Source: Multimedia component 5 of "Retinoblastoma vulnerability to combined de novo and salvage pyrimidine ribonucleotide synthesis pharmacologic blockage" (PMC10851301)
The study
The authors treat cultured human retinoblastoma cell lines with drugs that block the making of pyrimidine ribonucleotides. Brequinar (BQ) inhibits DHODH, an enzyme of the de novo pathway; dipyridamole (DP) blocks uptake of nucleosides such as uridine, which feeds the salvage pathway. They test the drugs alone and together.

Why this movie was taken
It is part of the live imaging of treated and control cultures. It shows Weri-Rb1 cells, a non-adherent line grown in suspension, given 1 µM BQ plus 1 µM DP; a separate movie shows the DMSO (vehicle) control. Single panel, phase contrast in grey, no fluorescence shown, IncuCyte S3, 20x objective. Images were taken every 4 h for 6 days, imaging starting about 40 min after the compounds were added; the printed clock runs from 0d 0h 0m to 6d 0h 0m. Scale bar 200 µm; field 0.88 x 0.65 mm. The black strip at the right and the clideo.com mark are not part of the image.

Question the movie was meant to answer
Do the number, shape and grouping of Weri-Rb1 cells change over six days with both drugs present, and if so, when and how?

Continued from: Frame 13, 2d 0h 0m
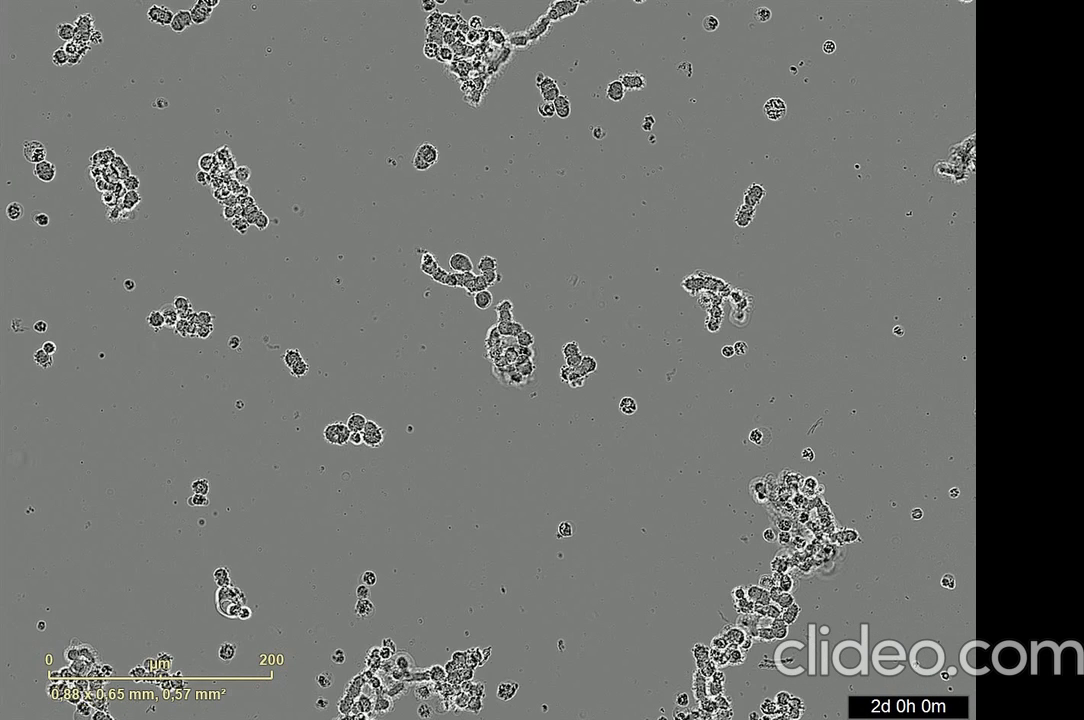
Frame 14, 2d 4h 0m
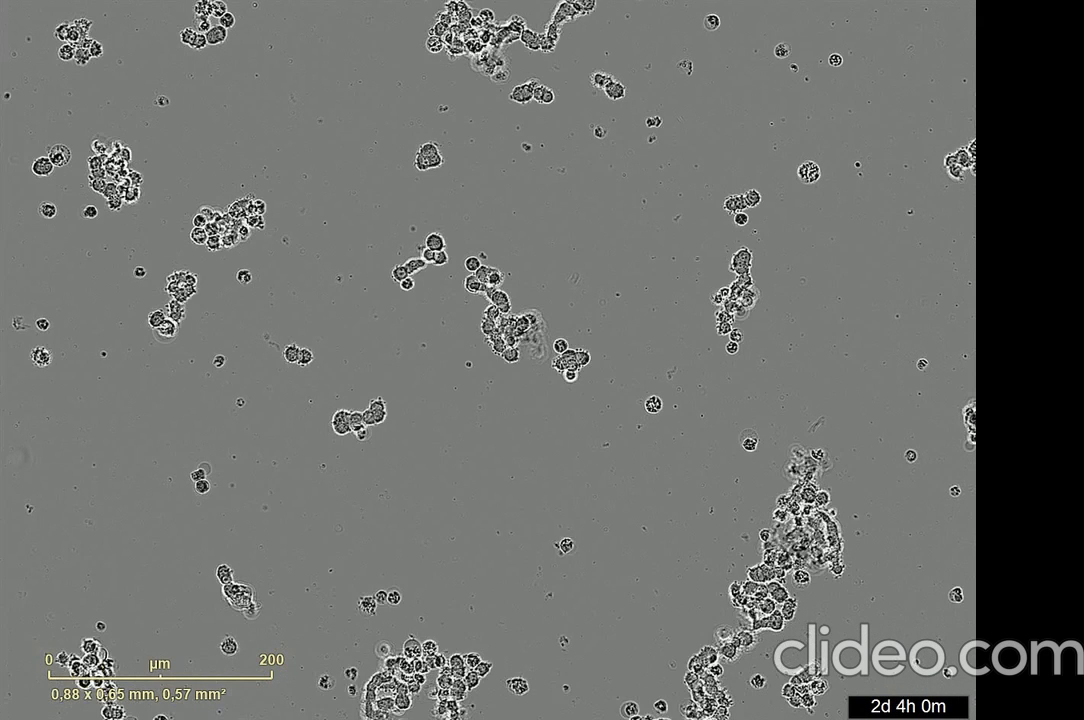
The cells exchange partners again near the centre, so their adhesion is still reversible after two days in both drugs. The branched group splits: its left-hand cells become a separate small chain, while its right-hand cells apparently link to the clump below. The lone round cell cannot be followed with confidence through this rearrangement, so its contact at 2d 0h is still not proof of bonding. To the right, a loose pair apparently joins the free end of the folded chain, while the large lower network stretches upward, its tip probably lifting out of focus.

Near the top, a lobed pair now looks like a compact trio, which could be a division or a hidden cell turning into view. The blistered cell has rolled again, but another isolated cell has lost its thin halo and shows small fragments beside it, perhaps a ruptured sac. That is one cell, not a wave of death. Number shows no convincing rise, which suits restrained cycling from pyrimidine shortage but does not establish it.

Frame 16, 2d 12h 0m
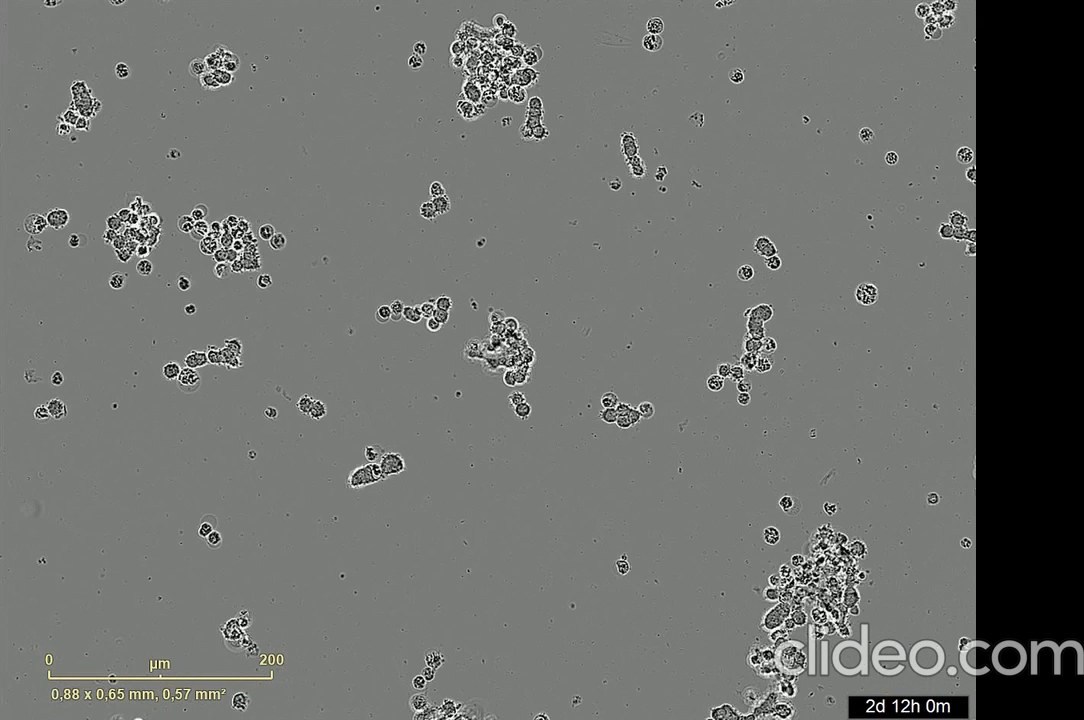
The cells begin to come apart from their neighbours within the clumps. Smooth, round, separately outlined cells appear around the rims of the two upper-left clumps at 2d 8h, and around the top and central clumps by 2d 12h; a few of these rim cells carry a clear sac. The vehicle clumps of this age stay mostly compact and knobbly, so this is probably an effect of the drugs: either the junctions weaken, or the cells round up and lose contact area. Mitotic rounding would not affect so many cells at once.

Near the top, the lobed trio shows the same change on a small scale, as one compact body with blurred internal borders opens into three distinct cells. New outlines therefore need not mean new cells.

Contacts still break and remake. The large lower network's raised tip returns to focus as crisp cells, while its upper mass parts from the lobe below at 2d 8h and apparently meets it again by 2d 12h. On the right, the folded chain drops its lower cells and regains a tail of small cells. The blistered cell and the cell with fragments both persist. Clumps crossing the edges obscure the count, and there is no widespread breakdown.

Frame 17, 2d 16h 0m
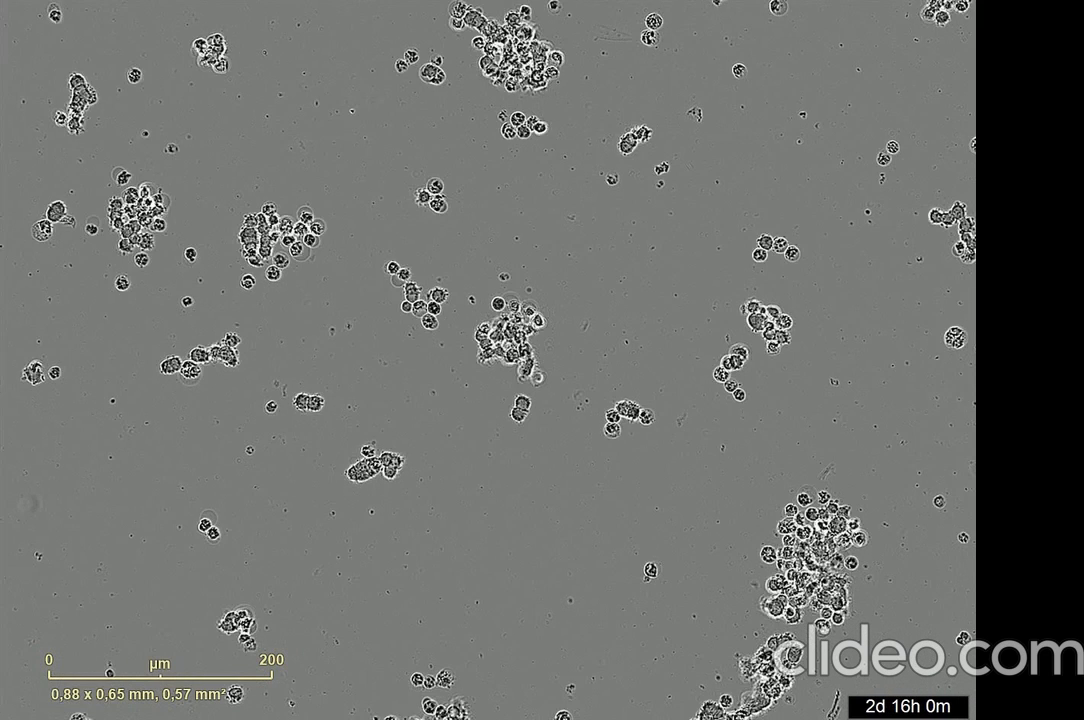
The loosening now reaches whole aggregates. The large lower network opens into a mass of separately outlined, round cells rather than folding tighter, and the branched group beside the central clump turns into a short string of distinct spheres, with only some knobbly cells left between them. Contacts are probably giving way, because cells coming back into focus could sharpen one mass but not several at once. The lower mass again stands apart from the lobe below, so their reunion at 2d 12h did not last. The isolated cells beside it now lie at its edge: the blistered one is apparently at the top, its faint sac still visible, and touching alone does not show adhesion. The folded chain on the right splits into a compact clump and a short bent chain.

The upper-left clump has turned about, but its smooth round cells persist. Mitosis usually lasts about an hour, so most are probably not dividing normally. Clear sacs like the old blister are now on more cells, at the rims of the left, central and lower clumps and on two cells of the trio near the top. This could be early membrane damage, perhaps from nucleotide stress. There is still no mass fragmentation or convincing gain in number.

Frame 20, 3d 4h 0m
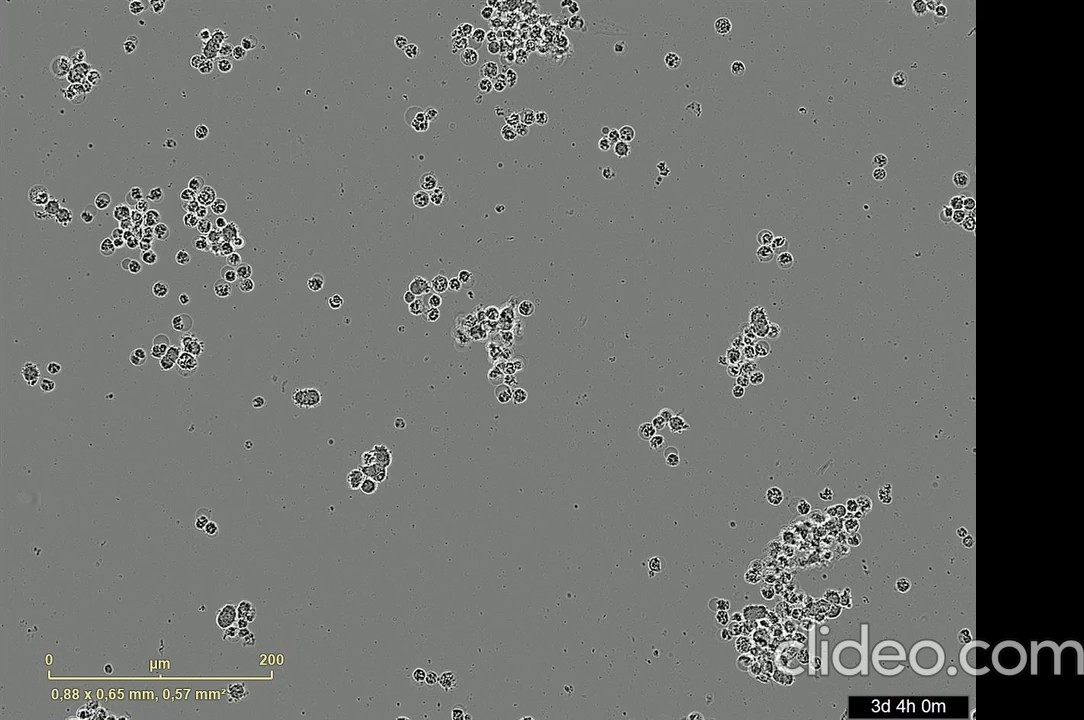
The change in condition now becomes general: most aggregates consist of smooth, round cells with coarse, dark interiors, and clear sacs appear on many of them. Sacs emerge on the central clump, the chain to its right and the small group between that chain and the large lower mass, then on several clumps at the left and top by 3d 4h. The plasma membrane is probably lifting away as cells lose volume control, with early death likely but unproven.

In the vehicle culture some single cells carry sacs too, so a sac alone is not specific to the drugs. Its clumps, however, stay mostly compact and knobbly at this age, so ageing of the culture does not explain the conversion of the clumped cells. Two to three days suits nucleotide stress accumulating after pools run down.

Fine debris between the cells also rises, from about 700 to 1,200 specks per mm², while the vehicle stays near 500. The cells are therefore probably shedding small fragments even though most stay whole.

Contacts loosen too. The upper-left clump unfolds into an arc by 2d 20h, sheds cells, and the large lower mass opens around a gap. Adhesion is not abolished: the two right-hand pieces rejoin by 3d 4h. Number shows no convincing rise.

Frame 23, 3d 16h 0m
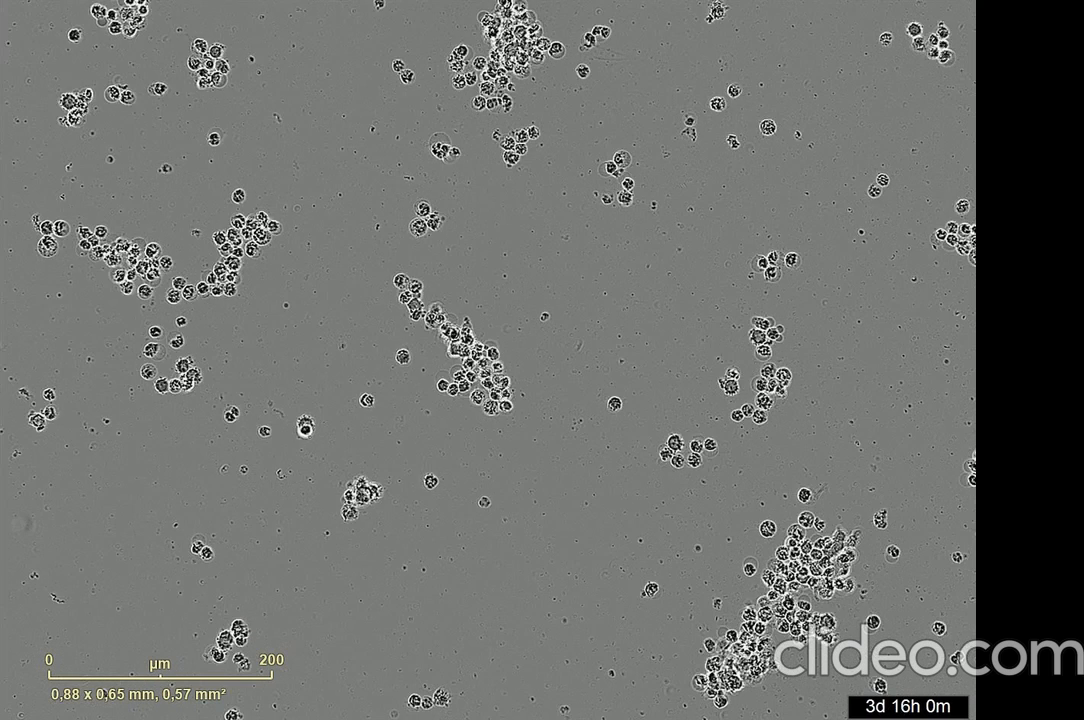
The cells' dying-like state persists and spreads, while their aggregates loosen into outlined round cells. Many now combine a smooth rim, coarse dark interior and clear sac, with only scattered larger, knobbly cells among them. This uneven response could reflect differences in cell-cycle stage or nucleotide reserves as the shortage takes hold; neither is visible here. Most sac-bearing cells stay whole, yet fine debris keeps building up, about 1.4-fold in twelve hours. The cells probably break down by shedding small pieces rather than by bursting, although a few small cells could also have fallen apart.

Adhesion weakens without disappearing. The central clump joins the branched group beside it by 3d 8h and holds it in one long chain, yet a cell at its edge comes away and stays single. The two left-hand masses become bridged. On the right, the clump stretches towards the small group below by 3d 12h, then breaks into pieces by 3d 16h; the large lower mass also pulls apart and closes up again.

One isolated oval pair, still knobbly at 3d 12h, now looks like a single cell with a bright spot, most simply a pair tipped on end. Number still shows no convincing rise.

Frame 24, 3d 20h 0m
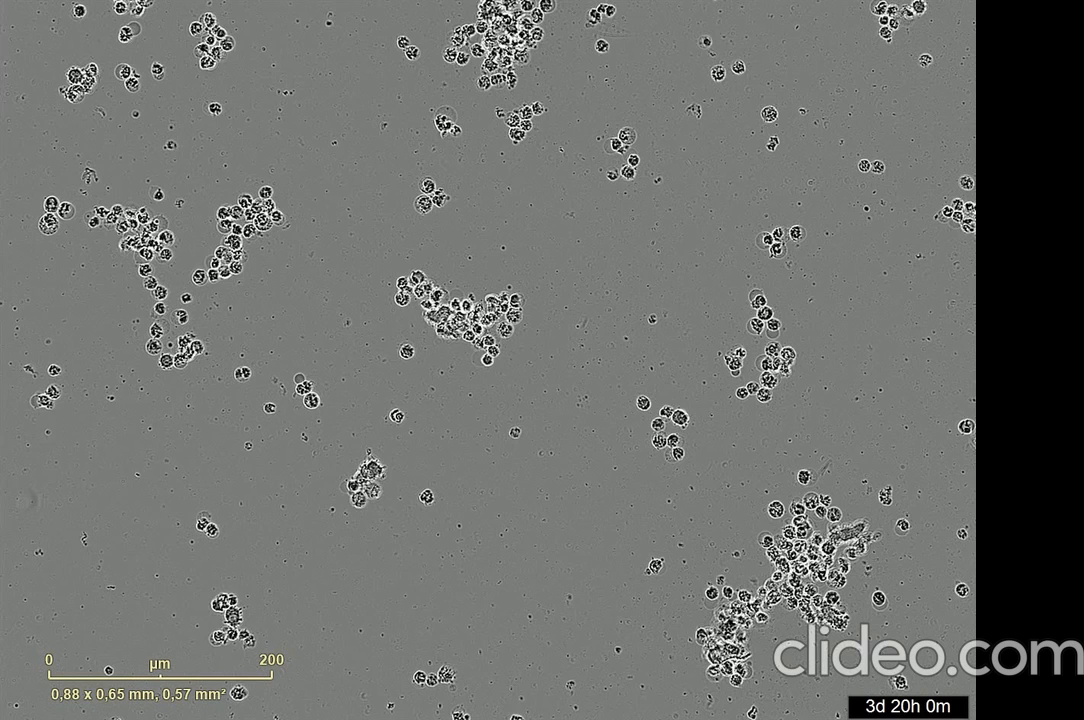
Under both drugs, the cells stay in their sac-bearing, probably dying state, and their loosened aggregates still rearrange. Near the centre, the long chain folds into a broader clump, so many contacts still hold while the cells pivot. On the left, the bridge between the two masses gives way: one mass now trails a sparse line of cells towards the small group below, perhaps the former bridge swung round.

The small clump to the right opens into outlined cells, with clear sacs on several. Turning may have exposed some of them, but sacs remain common while most cells stay whole. Known pyrimidine shortage effects, such as failing RNA and membrane lipid synthesis, could leave cells unable to control volume or repair membranes, though nothing here measures that.

The isolated pair with the bright spot shows how fast one cell can change. It was two tightly joined, knobbly cells at 3d 12h, and both are now smooth and round with coarse interiors, meeting only at a point. The conversion therefore takes eight hours or less in these cells, and it does not visibly break them up. Number shows no convincing rise, and debris thickens further without mass rupture.

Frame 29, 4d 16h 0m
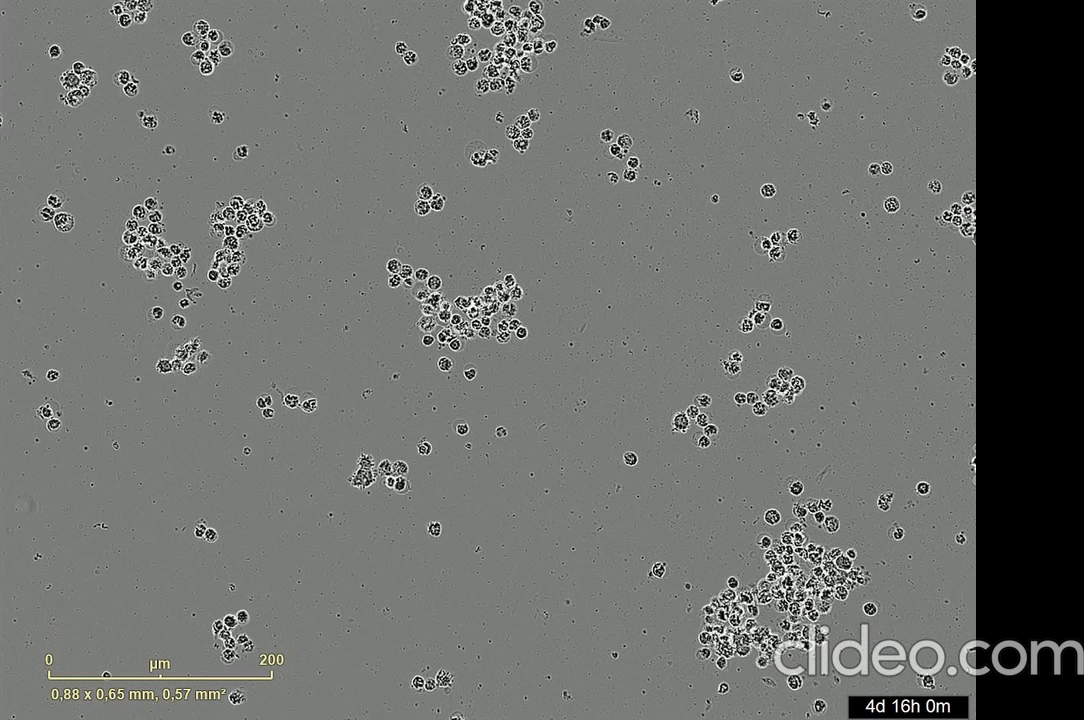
The cells now look largely arrested as well as damaged: they mostly stay whole but show no sign of multiplying. The small group above the large lower mass is a useful test. About six cells bend from a cluster into a row, an upright chain and a branched group over these 20 hours, yet none is clearly gained or lost, and the round cell beside them stays single. In other cells, pyrimidine shortage stalls the cycle in S phase [PMC6802504], or in G1 in one neuroblastoma line [PMC9798925], so arrest would fit, though membrane-damaged, dying cells would not divide either.

Contacts remain weak but real. The two left-hand masses touch at 4d 8h and part by 4d 12h, while the central clump keeps its broad form but leaves two single cells below it. The blurred finger on the lower mass resolves into separate round cells by 4d 16h, so it had probably been out of focus.

Coarse interiors and clear sacs persist without mass rupture, but fine debris climbs to about 2,400 specks per mm², four to five times the vehicle level. That suggests slow piecemeal breakdown of stalled or dying cells rather than rapid lysis.

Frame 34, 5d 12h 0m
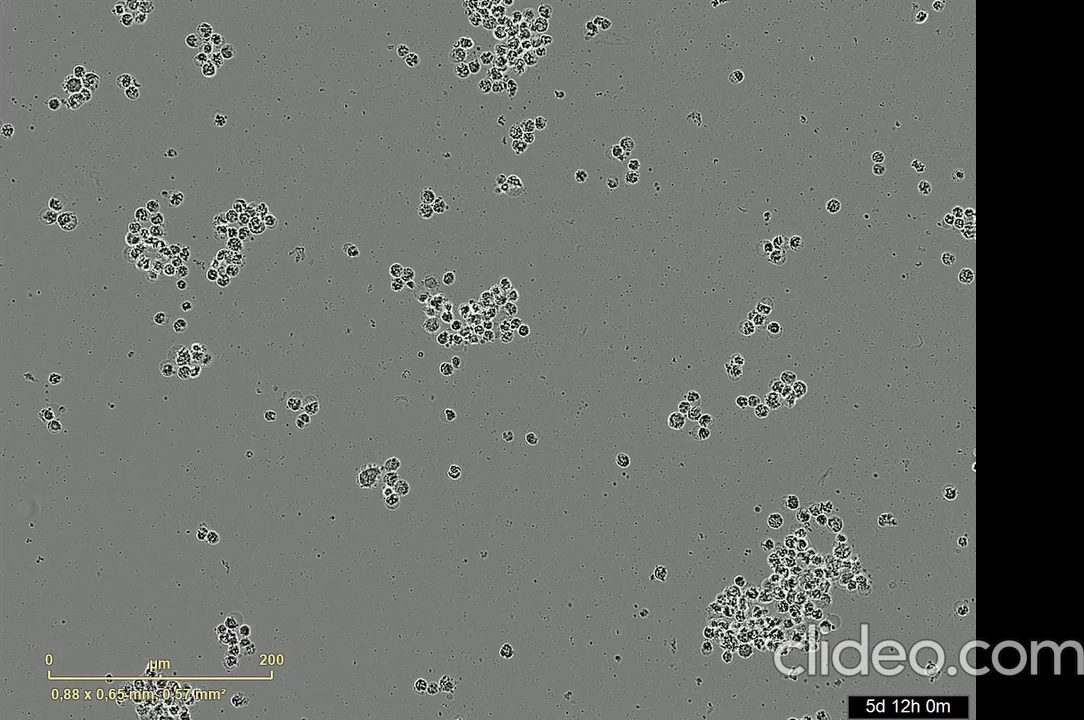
The cells remain mostly whole but look arrested, and their larger aggregates have become nearly still. The two left-hand masses, the central clump and the large lower mass largely keep their form over 20 hours, although a gap opens near the top of the lower mass. Lone cells and small groups still drift and pivot. In the vehicle culture the masses keep bending and reshaping over the same hours, so moving medium alone probably does not explain the difference. Living cells may tug on their neighbours, an activity that energy loss or damage could now be reducing; settling of flattened, loosened clumps onto the plastic is another possibility.

The small group above the lower mass turns repeatedly without clear gain or loss of cells, again consistent with halted division, while the vehicle masses grow. A clump entering across the lower edge by 5d 4h is not growth.

Clear sacs persist, fine debris reaches nearly 3,000 specks per mm² by 5d 8h, and one cell at the central clump's upper edge swells and turns pale from 4d 20h, probably a lysed ghost. Damage therefore continues, if slowly, without mass rupture; prolonged pyrimidine shortage would fit, but death remains unmeasured.

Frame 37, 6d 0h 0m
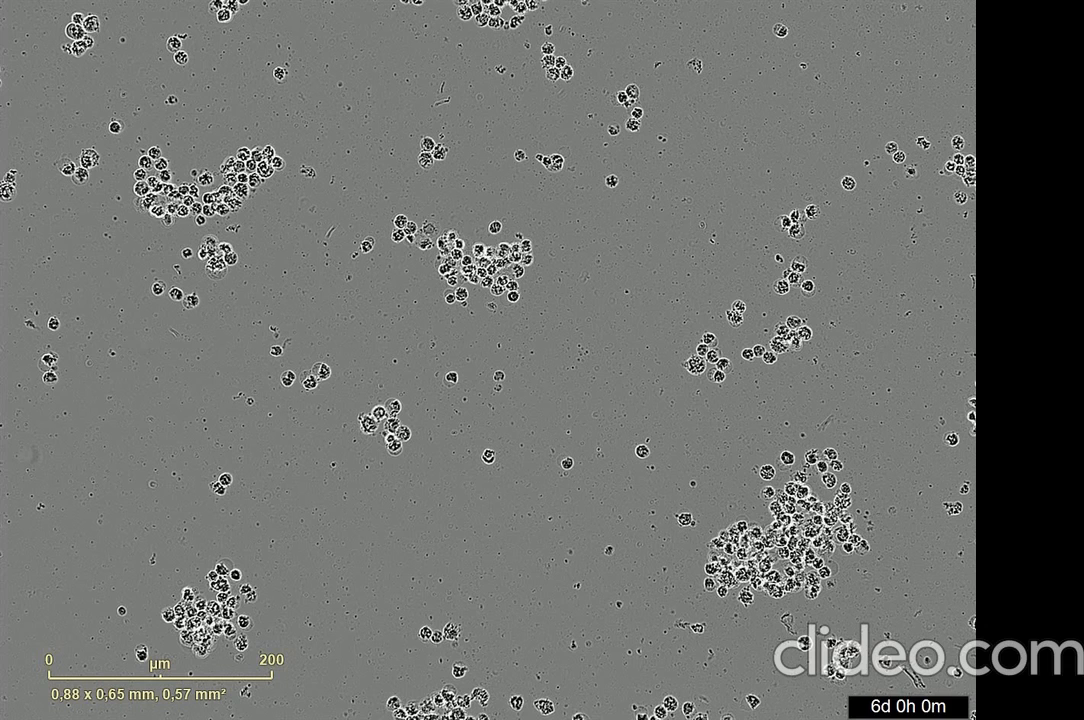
The cells end the six days largely whole, but damaged and apparently arrested. Their aggregates barely change until 5d 20h, then remodel within the last four hours: the two left-hand masses join into a U, and the large lower mass closes the gap near its top. Marks fixed to the well bottom shift with the cells by about 50 µm at the same step, so the plate itself sat differently under the lens. Moving the plate could have stirred the medium and driven the remodelling. Such passive reshaping would weaken my idea that failing cell activity explained the late quiet, and it shows that these aggregates had not settled firmly onto the plastic.

The small group above the lower mass still has about six cells, and the pale cell at the central clump's edge persists, supporting a lysed ghost. The large clump now in view at the lower left mostly came from below the edge, so it is not growth.

Overall, the cells cover about 16% of the field, as they did at the start, while the vehicle cells spread from 18% to more than 25% by 5d 20h in thick, compact masses. Debris is about ninefold higher than at the start, and flat in the vehicle through 5d 16h. Halted growth and slow breakdown therefore go with the drug treatment; whether pyrimidine starvation causes them needs a uridine or orotate rescue.

